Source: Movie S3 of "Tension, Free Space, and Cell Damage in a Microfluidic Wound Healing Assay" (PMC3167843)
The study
The authors grow confluent sheets of mouse mammary epithelial cells (CLS-1) on fibronectin in a 500 µm wide microfluidic channel. Three inlets feed side-by-side laminar streams, so a chemical can be delivered to one strip of the sheet while the rest receives plain culture medium. They use this to study the mechanics of the sheet and its migration without scratching it.

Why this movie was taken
It tests the mechanical state of the sheet without removing any cells. The left lane carries blebbistatin (100–200 µM in the methods), an inhibitor of non-muscle myosin II; the other lanes carry medium. The methods give 20 min of delivery, but the clock here runs from 0 to 43 min, about one frame per minute; whether drug flows throughout is not stated. Single brightfield panel, no fluorescent marker. Scale bar 100 µm. The cell density and the exact position of the boundary between streams are not marked.

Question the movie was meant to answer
Does blocking myosin activity in one part of the sheet change the shape or position of the cells, and if so, where and in which direction?

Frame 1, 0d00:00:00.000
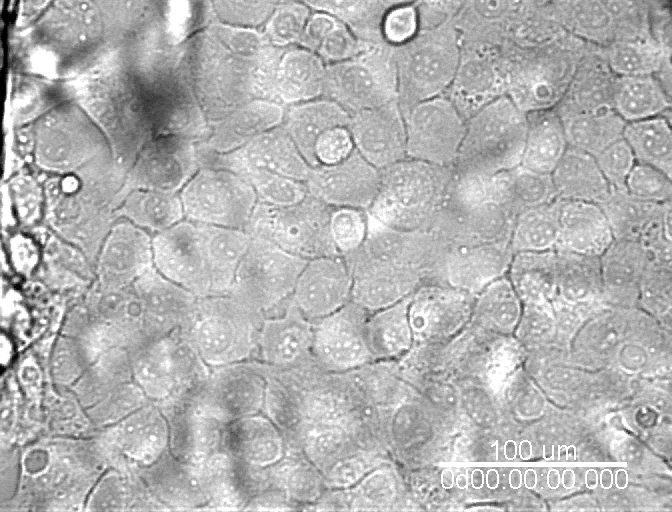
The mammary epithelial cells form a closed, one-cell-thick sheet that grips fibronectin below and neighbouring cells at the sides. In epithelia generally, myosin II pulls on actin that is anchored to cadherin junctions and to integrin adhesions. Each cell therefore tugs on its neighbours, and a sheet can sit still while under tension because the pulls balance. Blebbistatin holds myosin II in a state that binds actin only weakly, so the experiment weakens the motor on one side without removing any cells. If the sheet is under tension, the untreated cells should shorten and draw the weakened cells toward them, away from the left lane. If little tension is stored, or the substrate adhesions carry most of it, the borders should barely move.

At time zero the sheet is confluent: broad, flat polygonal cells, many about 30–40 µm across, meet along continuous borders with no open gaps, and their nuclei show several nucleoli. Rounder, vesicle-rich cells crowd the channel wall on the drug side, and a few compact, refractile cells within or on the sheet may be dividing, dying or being extruded. Shape alone cannot reveal the tension, so these borders and nuclei are the reference positions for any later shift.

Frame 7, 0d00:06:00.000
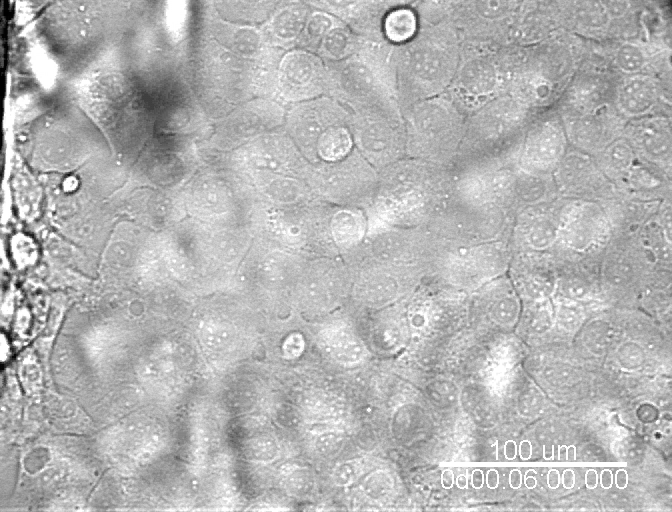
The sheet has not visibly yielded toward either side in the first six minutes: nuclei, round inclusions and the junction vertices that can still be traced keep their places to within a few micrometres. Either the drug has not yet weakened enough myosin, or fibronectin adhesions carry most of the load, so a local loss of pull is not passed on as displacement.

Some borders near the drug-side wall begin to look broken by 3–4 min, which could mean that the raised cell edges are flattening. The abrupt loss of border contrast across the whole sheet at 5 min is mostly a focus change, so it does not show that junctions opened.

One cell in mid-sheet does change: its scalloped body and cluster of nucleoli give way, from about 3 min, to a compact refractile body. Its nucleus is probably condensing as the cell dies or is extruded; with no open gap visible around it, this need not be a drug effect. The teardrop-shaped refractile cell at the upper edge rounds up, and by 5–6 min a dark bar crosses its middle. The bar is probably a plate of aligned chromosomes, so this is more likely mitotic rounding than loss of attachment.

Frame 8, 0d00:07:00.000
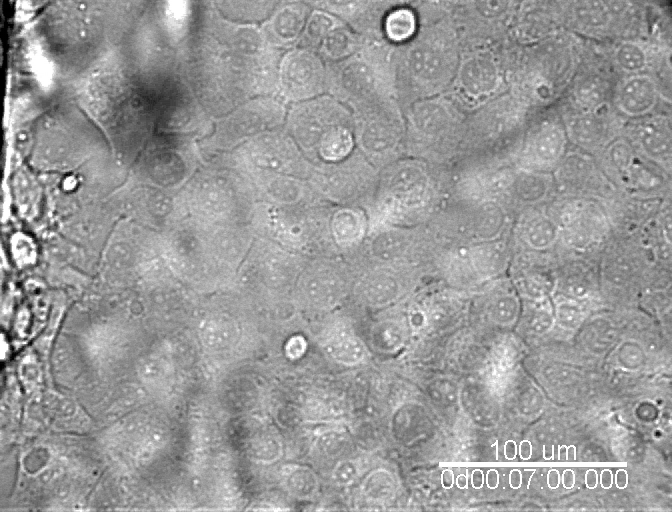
The sheet's balance of forces may be starting to shift. Between 6 and 7 min mid-sheet cells move about 0.5 µm away from the drug lane, while cells beside the drug-side wall and in the far medium lanes move only about 0.1 µm or less across the channel. A stage shift would carry them all together, so this is probably a first local strain, though one small step during a refocus is weak evidence. Blebbistatin usually inhibits myosin II within minutes of reaching it, so the motor may be partly weakened by now. Most junction corners, nuclei and inclusions are still within about 1–2 µm of their starting places, and fibronectin adhesions and the passive stiffness of the actin and keratin networks are probably holding them.

Borders and nuclear outlines sharpen across the whole sheet as focus returns. Several borders near the drug-side wall are traceable again, so their broken look at 3–4 min is weak evidence for flattening cell edges.

The compact refractile body in mid-sheet, about 11 µm across, looks brighter and more uniform, which fits continued condensation of a dying cell, though refocusing contributes. Its neighbours show no gap or inward pull. The rounded cell at the upper edge keeps its dark central bar, as a cell in metaphase would.

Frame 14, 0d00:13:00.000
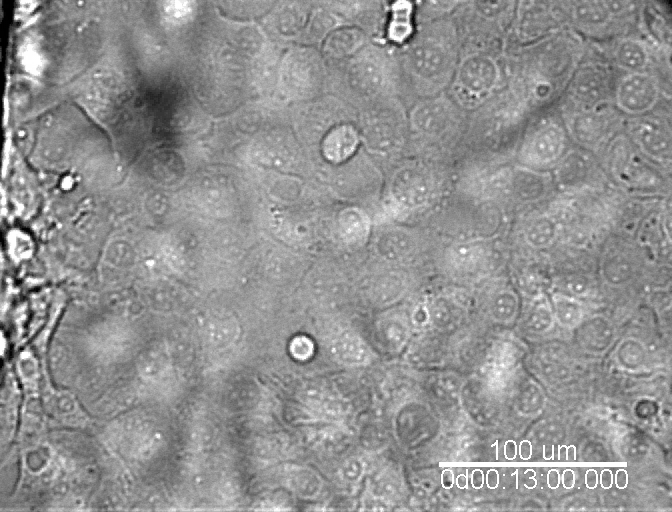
The sheet's balance of forces has now clearly shifted. Cells in mid-sheet move steadily away from the drug lane, at about 0.4 µm per minute, carrying nuclei, dark inclusions and both refractile bodies about 2–3 µm with them. Nuclei farther into the medium lanes and close to the drug-side wall move about 1 µm or less, so this is local strain rather than stage drift. Weakened myosin on one side would let the untreated cells' pull win, stretching the treated cells while those beyond shorten. The displacement is small, probably because fibronectin adhesions and passive stiffness still resist it.

The rounded cell at the upper edge is dividing. The dark bar across its middle resolves into two parallel bands by 8–9 min, probably separating chromosome sets in anaphase; the bands move apart as the cell elongates, small blebs appear at its pole, and a furrow pinches it into two lobes by 12–13 min. Furrow constriction normally depends on myosin II, and 25–50 µM blebbistatin blocked cytokinesis in cultured cells (PMC4886532). This cell lies about 210 µm from the wall and probably sits outside the effective drug stream.

The compact body in mid-sheet no longer shrinks. It swells slightly, to about 12 µm, behind a strong dark rim, as a rounded body standing above the sheet would.

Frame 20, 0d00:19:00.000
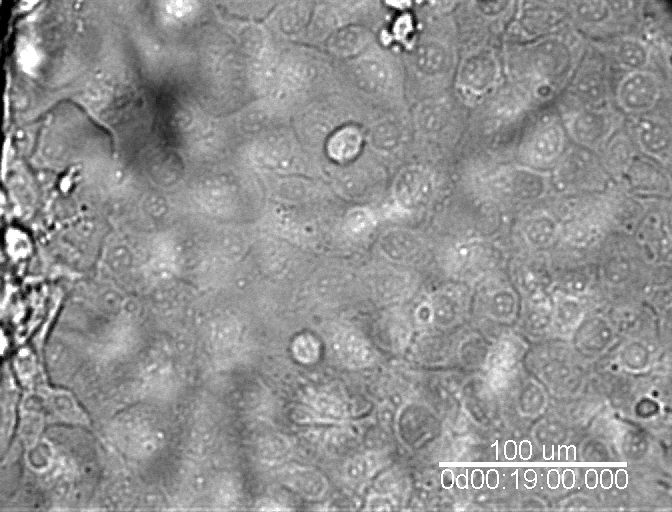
The untreated cells appear to go on winning the tug-of-war. Mid-sheet cells and both refractile bodies they carry move about another 2–2.5 µm away from the drug lane, while most cells by the drug-side wall and farther into the medium lanes shift about 1 µm or less. The slow continuation fits a sheet creeping against its fibronectin adhesions as myosin weakens, rather than snapping back elastically. Junctions still hold, with no gap visible.

Next to the wall, scattered granules give way by 15–16 min to a beaded line. It may be a thin cell process left behind by poor retraction, or aligned vesicles; a drug effect is only a guess.

The dividing cell completes its furrow. The bridge between the two lobes thins at 14–16 min; one daughter then sits against the upper edge of the field, and the other stays in view and becomes knobbly with blebs from about 16 min. Blebbing normally needs myosin II pressure, and 25–50 µM blebbistatin stopped it in M2 cells after a little over 20 min (PMC4886532), so this daughter's motor is probably active. The lower refractile body dims and broadens from about 12 to 14 µm, probably flattening or losing membrane integrity.

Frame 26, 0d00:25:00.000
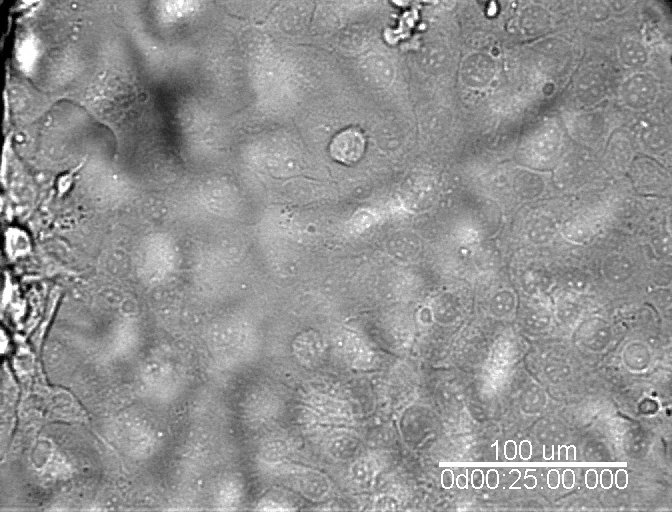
The sheet goes on creeping away from the drug lane, but with no acceleration. Mid-sheet cells carry inclusions and both refractile bodies about another 2 µm, while the outermost medium-lane nuclei and most wall-side cells shift about 1 µm or less. Myosin pull in the untreated cells probably still exceeds that of the weakened cells, with fibronectin adhesions slowing the slide. No gap is visible.

By the drug-side wall, a small teardrop-shaped cell bears a thin process toward the sheet, about 10–12 µm long and clear from 22 min. Its tip advances about 4 µm from the wall since 19 min, while a bright inclusion in the sheet just beyond it drifts slightly toward the wall. The sheet is therefore not visibly pulling the tip along, which favours an active protrusion over a stretched tether. The nearby beaded line breaks into scattered granules, favouring vesicles over a cell process.

The daughter cell in view keeps blebbing into an irregular cluster of lobes, while its sister stays against the upper edge of the field. Blebbing is common as daughters settle after division, though this long a spell could also reflect damage. The lower refractile body fades gradually and turns broad and granular; it may be flattening or lysing, though refocusing at 25 min exaggerates the texture.

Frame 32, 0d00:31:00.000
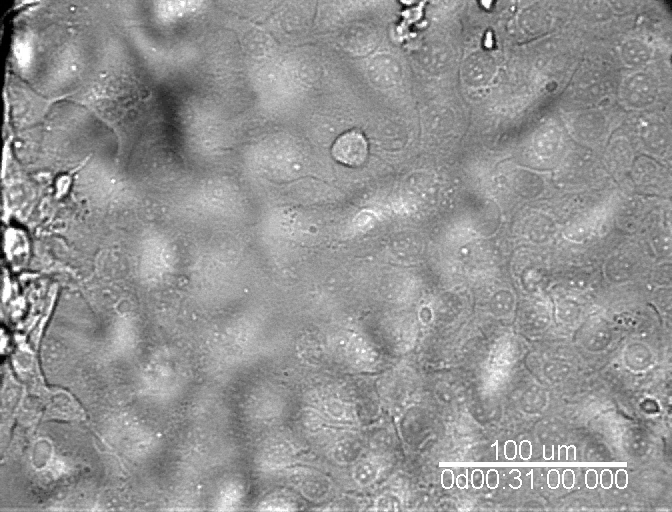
The sheet is still stretching, but the mid-sheet cells are slowing, from about 0.4 to 0.3 µm per minute. Most of them, with their inclusions and the upper refractile body, move about 1–2 µm farther from the drug lane. Passive stiffness and fibronectin adhesions are probably taking up more of the untreated cells' pull. Several wall-side cells instead shift slightly toward the wall, up to about 2–3 µm along one strand, so the treated cells between are probably being lengthened as their own contraction weakens. No gap is visible.

The teardrop cell's process persists and its tip advances about another 3 µm from the wall, while the bright inclusion in the sheet beyond it drifts the other way. This again favours an active protrusion, or a process lying free on the sheet, over a tether pulled by it.

In one cell of the presumed treated zone, a small inclusion becomes a bright-rimmed sphere at 29–30 min and fades again at 31 min. It may be a swelling vacuole or a surface bleb, or a vesicle changing height.

At the upper edge, a refractile drop-shaped body glides about 16 µm along the channel, a second behind it, while neighbouring nuclei barely move. Both are probably loosely attached. The blebbing daughter cell rearranges its lobes but shifts as a whole only about 1–2 µm, like the sheet around it, so it is probably still attached.

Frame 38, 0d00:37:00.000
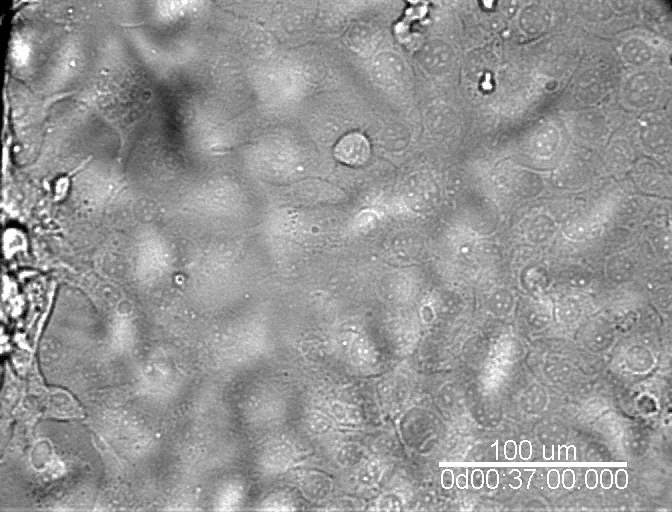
The sheet still creeps away from the drug lane, now at about 0.2 µm per minute, half its early pace, and the earlier displacement has neither recoiled nor reversed. Many mid-sheet cells carry their inclusions and the upper refractile body about 1 µm farther, while most medium-lane nuclei barely move. The teardrop cell's body shifts slightly toward the wall. Treated cells between are therefore probably still lengthening slightly, with fibronectin adhesions and passive stiffness resisting the pull. No gap opens.

In one cell of the presumed treated zone, the inclusion that was bright-rimmed at 29–30 min shrinks to a dark spot by 33–34 min and becomes a bright-rimmed sphere again by 36–37 min, without leaving its place. A second cycle of the same change fits a vacuole or surface bleb that fills and empties repeatedly; a vesicle moving up and down would look similar.

The loose drop-shaped body glides about 23 µm along the channel in uneven steps, fastest at 34–36 min. This suggests flow dragging a body that intermittently sticks to the sheet. The compact cell in the far medium lane looks ragged at 37 min, but defocus there prevents calling it fragmentation.

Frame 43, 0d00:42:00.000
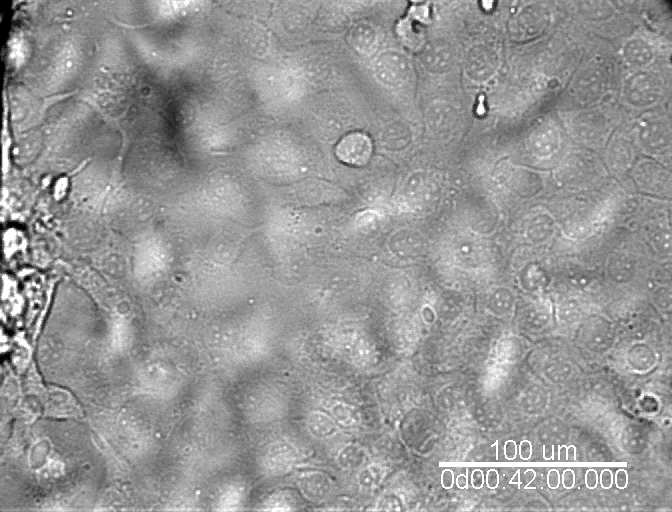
The sheet keeps creeping at the same slow pace: mid-sheet cells advance about another 1 µm, roughly 0.2 µm per minute as in the previous interval, and the far medium-lane nuclei barely move. A few inclusions in the cells toward the drug lane shift nearly 2 µm away from it. The tug-of-war has therefore slowed but not reached balance; adhesions and passive stiffness probably carry most of the load that weakened myosin no longer bears, and give way slowly. No gap opens and nothing recoils.

The bright-rimmed sphere in the treated-zone cell turns irregular at 38–39 min, then shrinks to a small dark spot by 42 min. This second collapse supports a vacuole that fills and empties, or a surface bleb that extends and retracts; a vesicle changing height remains possible.

The teardrop cell's process stops lengthening and its tip draws back slightly, although mid-sheet creep continues. The process therefore does not follow the moving sheet, as a protrusion that has stopped growing would not. The loose drop-shaped body glides about 12 µm, mostly at 38–39 min, then nearly stops, supporting intermittent sticking. The far medium-lane compact cell has a rounded rim again, so its ragged look was defocus.

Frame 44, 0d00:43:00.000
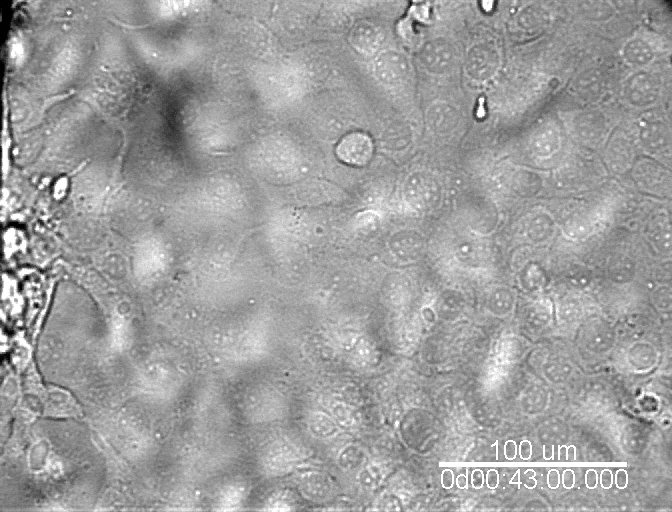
The sheet does not recoil in this last minute: mid-sheet nuclei, inclusions and the upper refractile body move about 0.25 µm farther from the drug lane, while far medium-lane nuclei stay still. That small step matches the slow creep of the previous minutes, so the cells have probably not stopped. In total, mid-sheet cells have moved about 10–14 µm away from the drug lane, mostly before 31 min. This direction fits untreated cells outpulling myosin-weakened ones, with adhesions and passive stiffness limiting the slide. Without an undrugged control here, spontaneous migration remains possible.

In the treated-zone cell, the dark spot left by the collapsed sphere becomes two or three smaller granules. The vacuole may be breaking up, though a small height change could look similar. Beside the teardrop cell, one refractile bead becomes a small cluster; several beads were also visible there at 41 min, so these are probably blebs or vesicles that come and go. The teardrop cell and its process stay put.

The daughter cell at the upper edge has lost most of its blebs and has a smoother, less refractile lower side, as a daughter cell spreading again after division would.

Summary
The epithelial sheet is a set of linked contractile cells: myosin II pull passes through junctions to neighbours and through adhesions to fibronectin, so local weakening should unbalance it. Through about 6 min the cells mostly hold their places. From about 7 min mid-sheet cells creep away from the drug lane at roughly 0.4 µm per minute, slowing after 25 min to about 0.2 µm per minute by 31–37 min and holding that pace to the end. There is no recoil, which fits viscous resistance from adhesions and passive stiffness.

Mid-sheet cells carry inclusions and the upper refractile body about 10–14 µm in all. Many wall-side cells move about 3–6 µm toward the wall, mostly after 7 min. Between two traced inclusions in the presumed treated zone, the cells lengthen across the channel by about a fifth; beyond, medium-lane cells shorten by perhaps a seventh. The largest smooth area beside the wall contains a nucleus with nucleoli from start to end, so a thin cell covers it there; smaller smooth areas could be thin cells or openings. One mid-sheet cell condenses by 7 min, then swells and fades by 25 min, probably dying. Another, about 210 µm from the wall, divides: its chromosome plate splits by 8–9 min, a furrow forms by 12–13 min, and the daughter in view blebs, then smooths by 43 min.

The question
Partly. Cells do change position and shape: mid-sheet cells shift toward the medium lanes, strongest roughly 150–190 µm from the drug-side wall, while the farther medium-lane cells move only about 1–6 µm. The 0 and 7 min frames give the reference, 25 min shows the shift and 37–43 min its slow continuation. Stretch on the drug side with shortening beyond fits untreated cells outpulling myosin-weakened ones, so the sheet was probably under tension. In the paper's trypsin movie (S1), the left stream cleared a strip about 150 µm wide from the wall; if the stream was similar here, the cells that stretch lie mainly inside it and those that shorten outside. The movement toward the wall adds stretch at the drug side. Causation remains unproven: there is no vehicle control or washout, the stream boundary is unmarked in this movie, and spontaneous migration could contribute.

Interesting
First, some wall-side cells have concave edges from the start, which sharpen into strands by 37–43 min, and the teardrop cell keeps a thin process from 22 min. The process tip advances from the wall while the sheet beside it drifts toward the wall, so it is more likely an active protrusion than a stretched tether. Stretching between wall and sheet could explain the strands. I am moderately sure of the shapes, less of the cause. Membrane and junction labels, with vehicle and inactive-enantiomer controls, would distinguish thin cells from gaps.

Second, a cell dividing and blebbing outside the presumed drug strip acts as an internal check that myosin II works there, because 25–50 µM blebbistatin blocked cytokinesis and blebbing in other cells (PMC4886532). It is only one cell, and a late or weak dose could also spare it. Dye in the drug stream, with many divisions scored in each lane, would test this.

Third, nuclei and borders in the presumed treated zone lose definition by 25 min, while many medium-lane nuclei stay sharp. Treated cells may change height as tension falls, but focal tilt could do the same; confidence is low. Confocal z-stacks with the drug stream marked by dye would test this.

Fourth, the upper mid-sheet refractile body is a rounded, granular cell about 20 µm across. It seems enclosed by a larger cell at 7 min and stays intact through 43 min. It could be a cell inside another or a detached cell lying on top; confidence is low. Membrane labels, a death dye and z-stacks would decide.

